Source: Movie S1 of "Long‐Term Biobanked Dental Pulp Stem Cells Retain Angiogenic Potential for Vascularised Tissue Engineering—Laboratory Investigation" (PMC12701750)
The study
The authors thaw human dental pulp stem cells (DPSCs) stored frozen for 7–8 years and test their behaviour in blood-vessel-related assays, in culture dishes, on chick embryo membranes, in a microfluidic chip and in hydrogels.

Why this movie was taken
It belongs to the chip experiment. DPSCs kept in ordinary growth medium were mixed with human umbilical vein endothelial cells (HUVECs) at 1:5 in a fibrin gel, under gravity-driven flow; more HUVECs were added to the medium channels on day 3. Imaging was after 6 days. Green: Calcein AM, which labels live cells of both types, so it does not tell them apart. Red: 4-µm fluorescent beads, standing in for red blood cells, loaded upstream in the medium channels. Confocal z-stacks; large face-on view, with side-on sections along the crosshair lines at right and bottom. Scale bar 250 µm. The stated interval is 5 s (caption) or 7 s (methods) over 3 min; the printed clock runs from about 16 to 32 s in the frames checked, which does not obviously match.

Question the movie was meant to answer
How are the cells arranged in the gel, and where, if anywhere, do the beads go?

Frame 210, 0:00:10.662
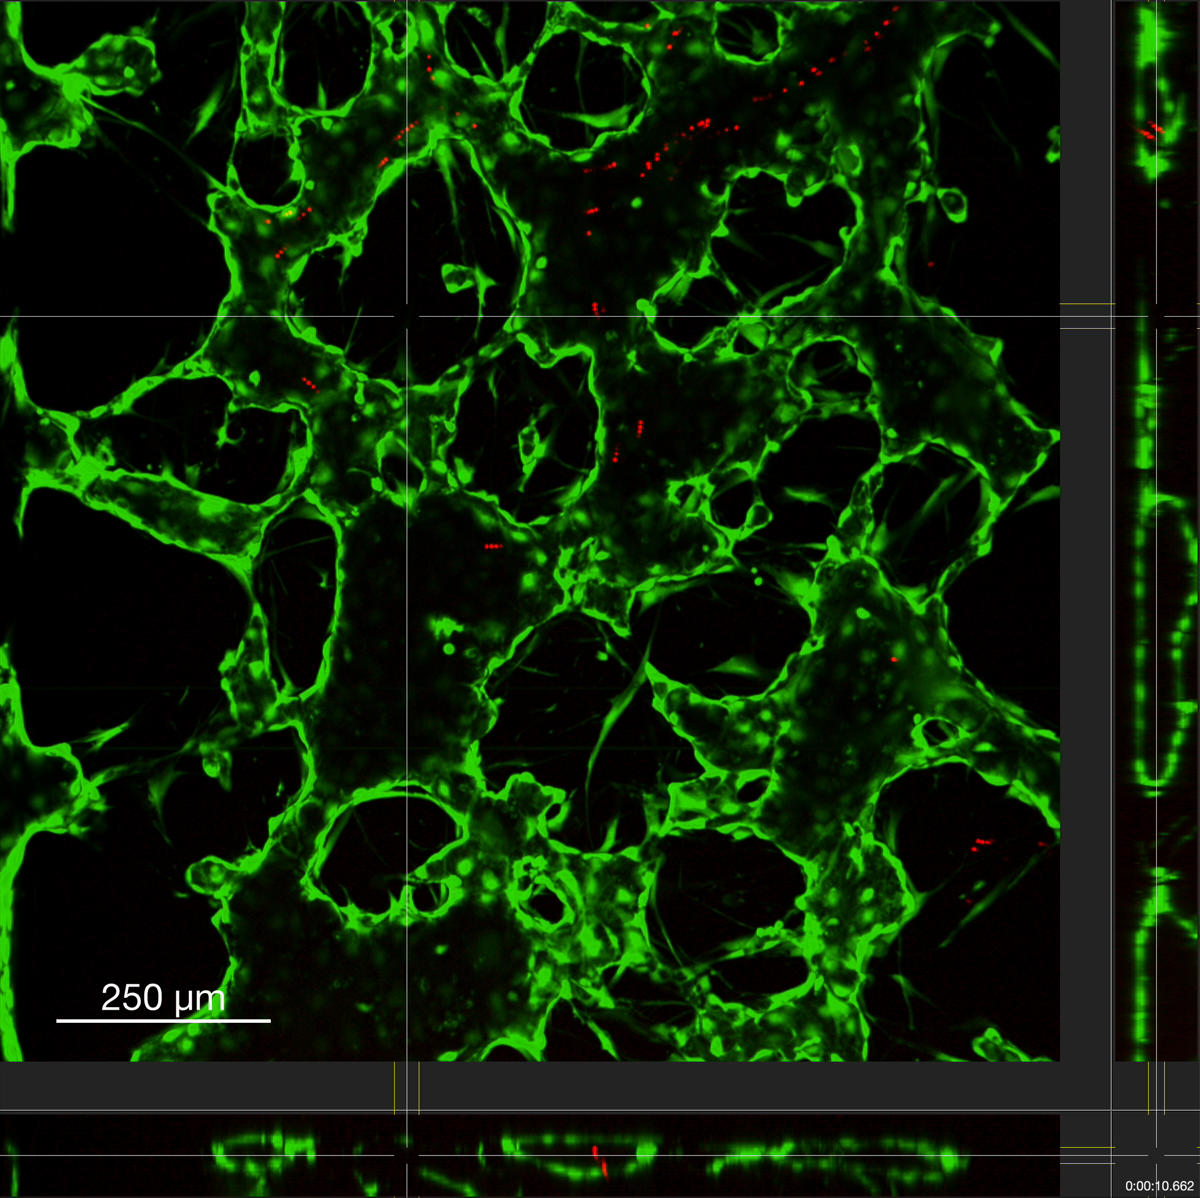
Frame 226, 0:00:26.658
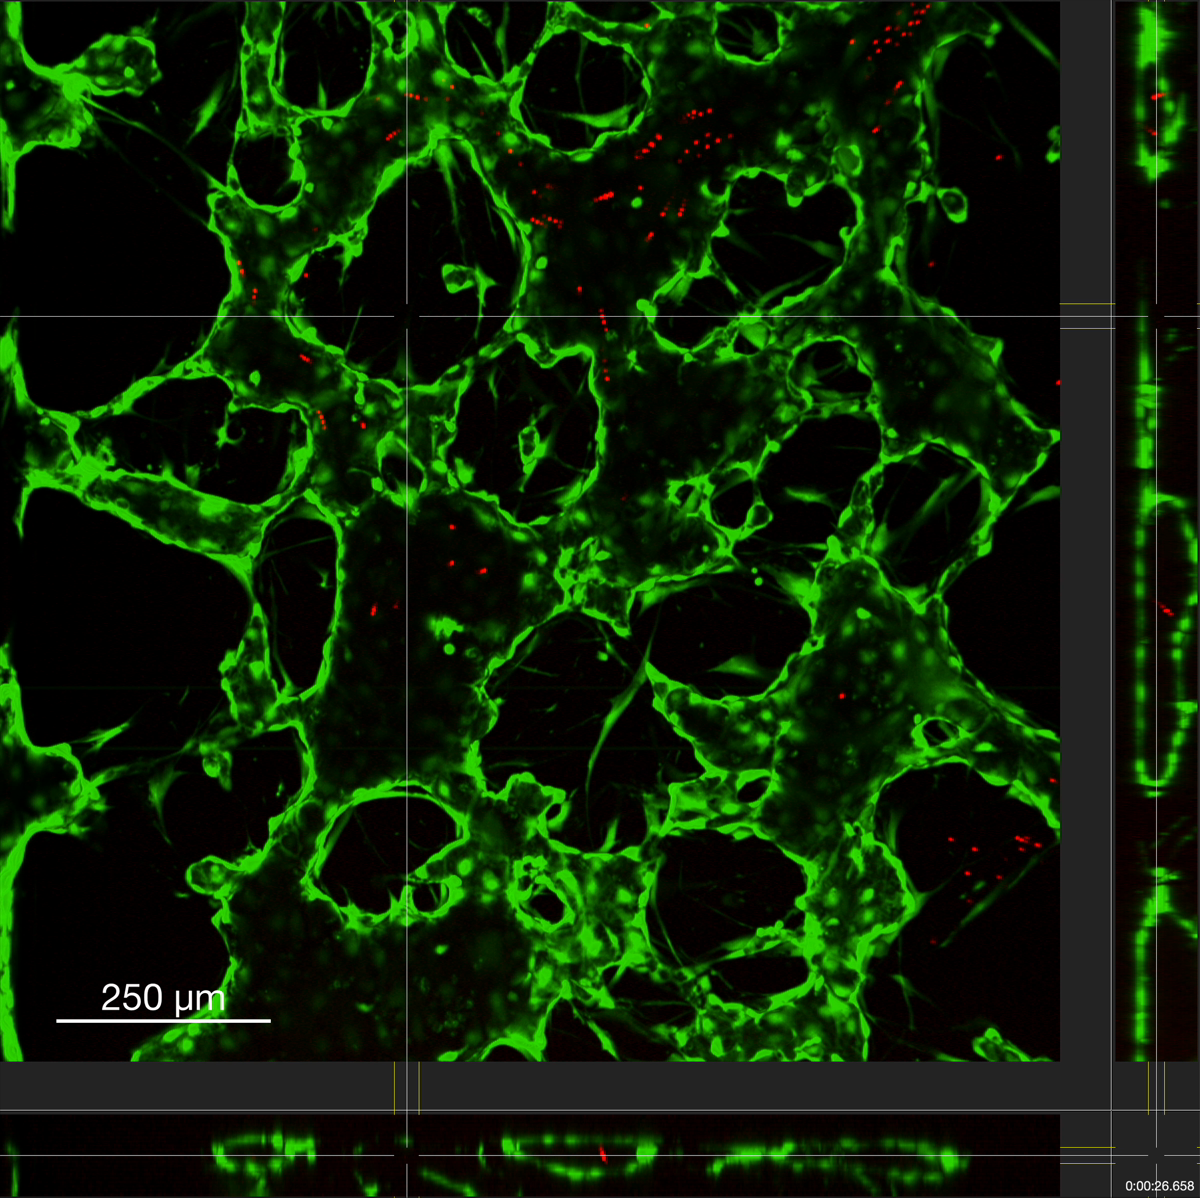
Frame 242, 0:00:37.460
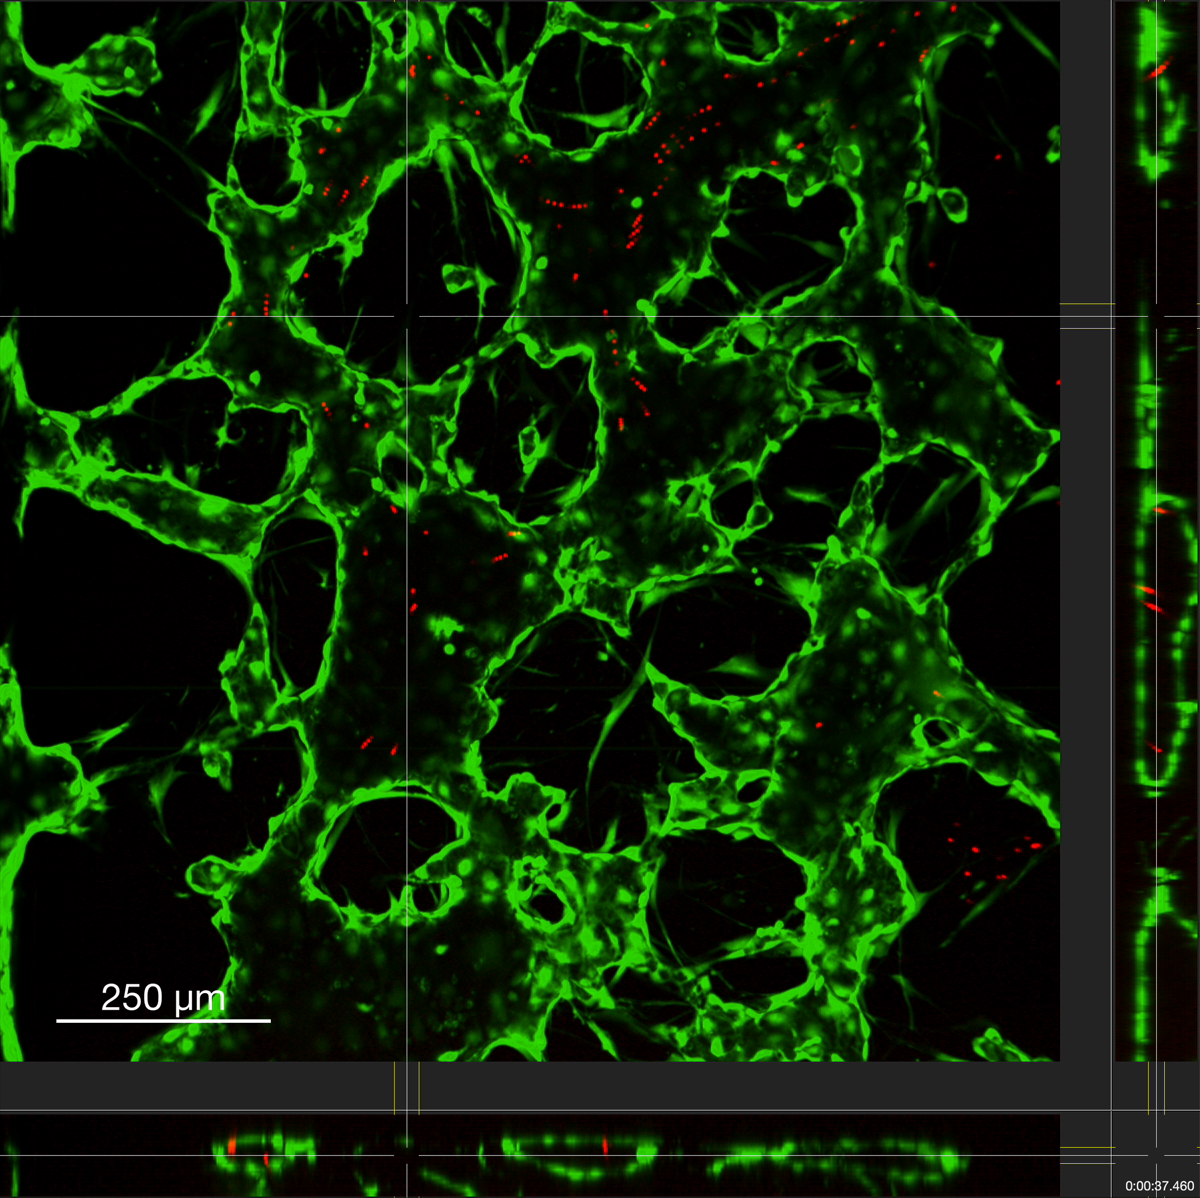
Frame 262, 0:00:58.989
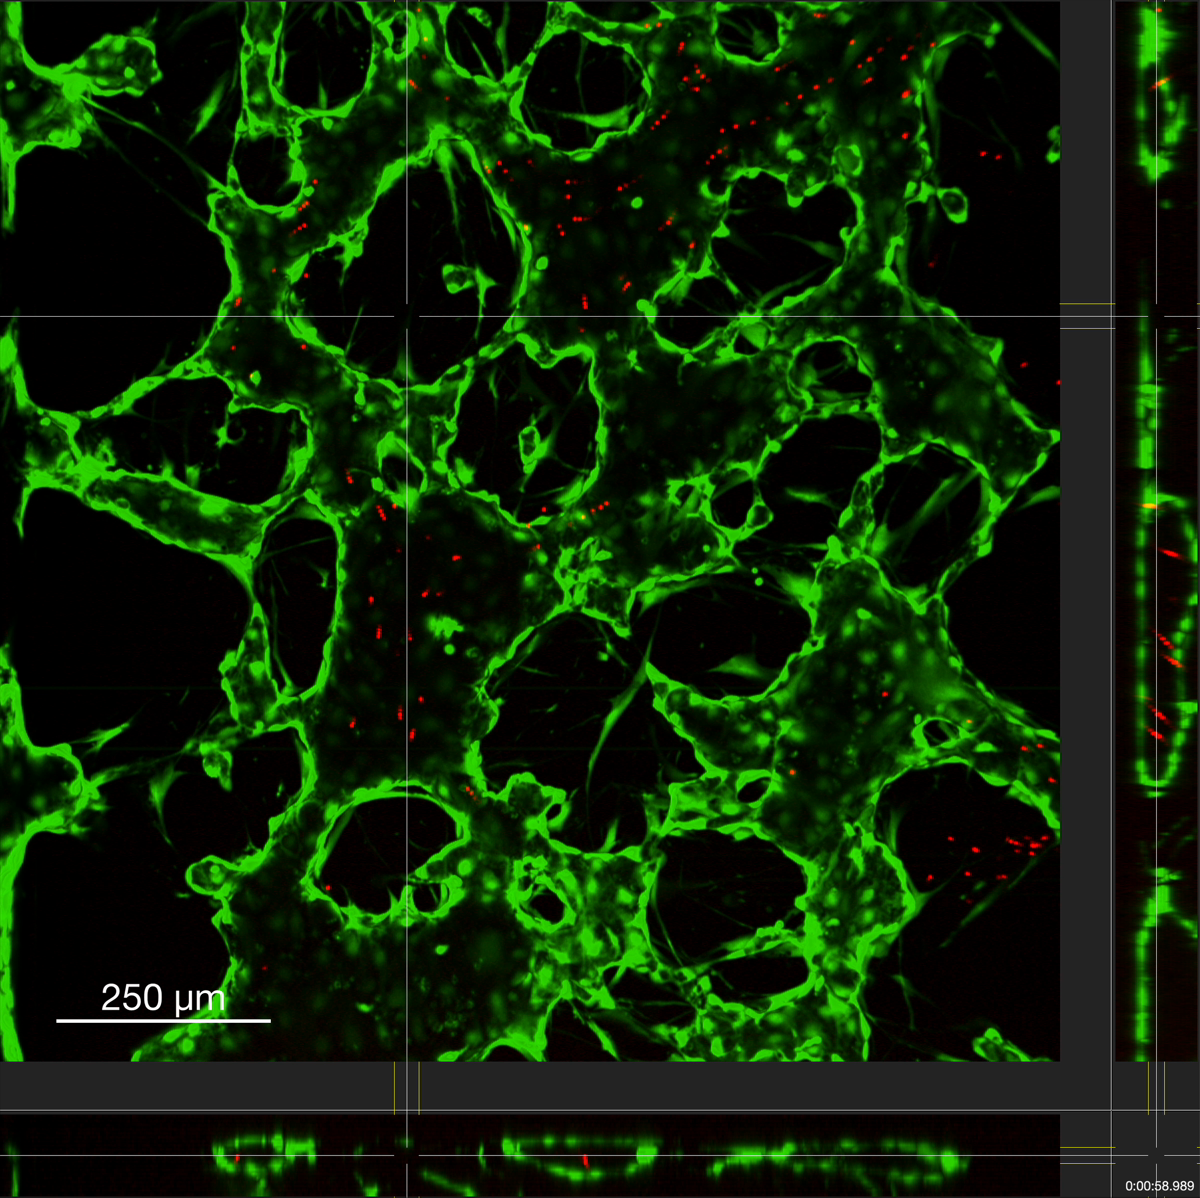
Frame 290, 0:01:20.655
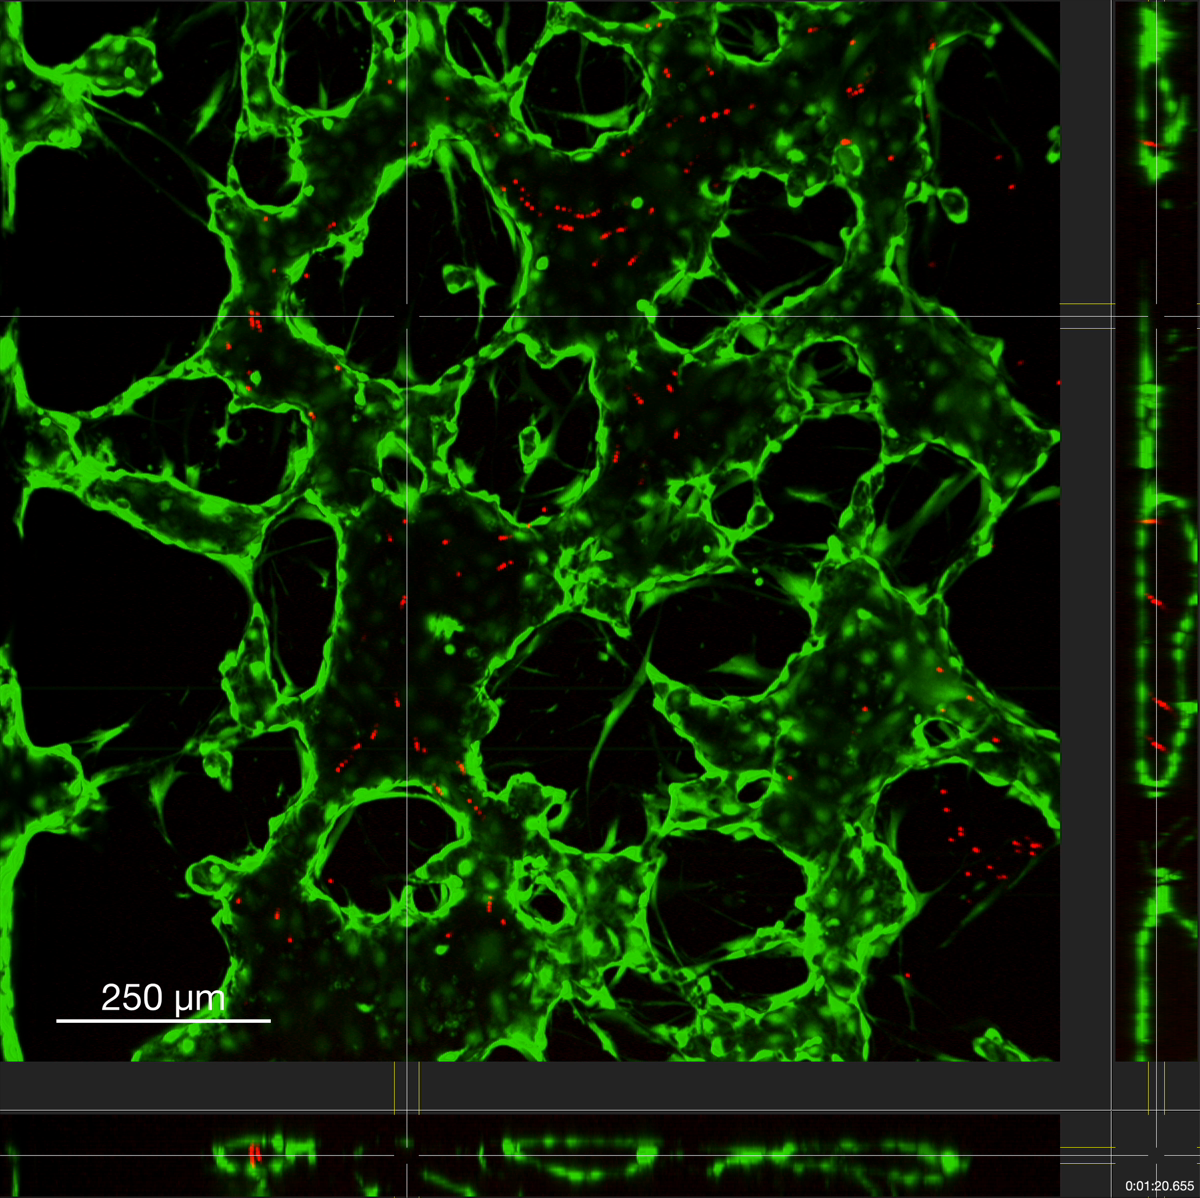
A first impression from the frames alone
Beads enter a space outside the labelled walls from the right, then stop and stay, so transport is not fully contained. Seen: beads in this space rise from a few at about 10 s to about 7 at 0:16 and about 17 by 1:20, then hardly change. They arrive from the right edge, slow and stop. Once stopped they move less than about 1 µm while lumen beads keep being replaced. A faint thin calcein-positive line runs obliquely along the far side of the group, so the space may be bounded by a cell or a weakly labelled wall. Established: fibrin pores are typically much smaller than 4 µm, and a free 4-µm bead would wander more than this. Inference: the beads enter a pre-existing gap (gel tear, gel-device interface, immature or poorly labelled lumen) and lodge where it narrows. The gain that then stops suggests the gap fills or clogs, or its supply ends. This matters because it is the main evidence against complete containment.

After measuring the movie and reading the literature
Stopped beads probably entered at the chip's edge
About 18 beads come to rest outside the vessels near the upstream edge, most likely after entering an unsealed strip beside a plastic post of the chip, while 12 of 13 gel islands enclosed by vessels stay bead-free.

What cannot be tested comes first. There is one chip and one movie, no section through the pocket, no view beyond the right edge and no label for endothelium or fibrin. Where the beads come from, and what the space is, are inferences.

The observation holds. In one loop of 36 time points the dark lower-right pocket rises from 2 spots to 16 by 80 s and then stays at 16-19; 17 of 19 arrests begin in the first 97 s. Beads move at several um/s, slow and stop. Most stopped beads then step far less than a free 4-um bead would, though 6 of 17 shift 1.1-1.9 um net, more than the reader said. About 5 of 17 can be followed in from the right, 5 more stop near the edge, and 7 are untraced.

The chip's layout changes what this probably means. The gel lies between rows of triangular posts (Figure 6B). Spacing them from the clearest post predicts another whose tip is at the end of the faint strand, with the strand 1-8 px from its face. No bead spot of 649 lies well inside a predicted post. These fits have weaknesses: I chose the tip and angle by eye, the figure's plain angle puts the strand 7-27 px off, and shifts of 10-30 px also give zero. The large dark left-edge areas overlie predicted posts, so they are no control. Two other right-edge wedges, B and C, also collect beads.

The better control is the islands enclosed by vessels: 12 of 13 hold no bead throughout, and one has a single spot at its rim. No spot was seen on the vessel wall facing the pocket, but that test recovers only 109 of 181 synthetic beads, so wall or vessel-mouth leakage remains possible at about 12%.

I think beads most likely (about 75%) enter from the upstream channel at an unsealed gel margin beside a post. The reader's account of entry from the right into an existing gap, including a gel-device interface, is plausible. The stronger conclusion, that this is the main evidence against vessel containment, is not supported by these data, nor fully excluded. It concerns 4-um beads only. Clogging is untested; nearby sites keep receiving beads, which leans against failing supply.

The paper does not discuss these beads, but Figure 6D shows them and its caption says 'minimal leakage'. Figure 6C shows heavy build-up at the same edge in other conditions. A closely matching protocol adds endothelial cells to side channels precisely to prevent tracer leaking into the gel (PMC8861308). What remains new is a bead-by-bead time course in one chip: real, but ordinary.

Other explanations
1. Escape through the neighbouring vessel's wall or mouth, the reading that would count against containment: about 12%. Against: 0 spots on the pocket-side wall (3009 px, 36 time points). But the detector found only 109 of 181 synthetic beads placed on that wall, and a bead can cross between time points, so this is weak. Traced beads start near the right edge, and enclosed islands stay empty beside busy lumens. A defect at the off-field vessel mouth is not excluded.
2. A closed, weakly labelled or immature lumen: about 9%. For: vessel on one side, strand on the other, speeds of several um/s. Against: strand near a predicted post face; beads stop rather than pass; similar events beside other predicted posts.
3. Beads settled on floor or roof: about 3%. The bright beads (peak 160-215) are as bright as lumen beads in the displayed mid-depth slab; no section passes through the pocket, and faint beads may lie elsewhere.
4. Artefact (looping, bleed-through, drift, focus): about 1%. Looping and bleed-through handled; drift 1 px; lumen floors brighten during the loop, so focus or tissue shifts somewhat, but individual arrivals are seen.
5. Beads fixed before loading: rejected for all but one or two faint spots present at the start.
Plateau: clogging versus ending supply is undecided. The nearby vessel holds 4-6 spots in the second half and pocket B gains late, which leans against loss of supply.

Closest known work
PMC8861308 (opened) is nearest: bone-marrow or fat stem cells with HUVECs in a hydrogel chip, same 90/50 uL flow, 2-um beads filmed for 3 min. It says HUVECs are seeded in the side channels 'to prevent tracer leakage from the medium channel into the hydrogel matrix', and that only vessels open at the hydrogel-medium interface carry beads. Same: the leak route. Left as new: only the time course of single 4-um beads slowing and stopping in one dental-pulp-cell chip; not found in the parts read.
PMC6944695 (opened, passages): beads confirm perfusion; nothing on beads lodging in gel in those passages.
PMC12790315 (opened, passages): tooth-on-chip; no bead perfusion in those passages.
PMC8705798 and PMC7726569: search entries only.

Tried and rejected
Raw red counts were swamped by green bleed-through (about 224 false spots in the left gel) and replaced. Left-edge dark areas were dropped as controls because they overlie predicted posts. Wall-crossing test: none found, but synthetic-bead recovery on the wall is only 109 of 181, so I no longer treat it as strong. Post-layout shift test: zero spots inside holds for shifts 0 to +30 px, so it does not pin the layout. In pocket B one bead crosses right to left at 3.5-6.4 um/s and stops near the vessel's outer wall; whether it entered is unresolved. Search on gel detachment from posts: nothing relevant.

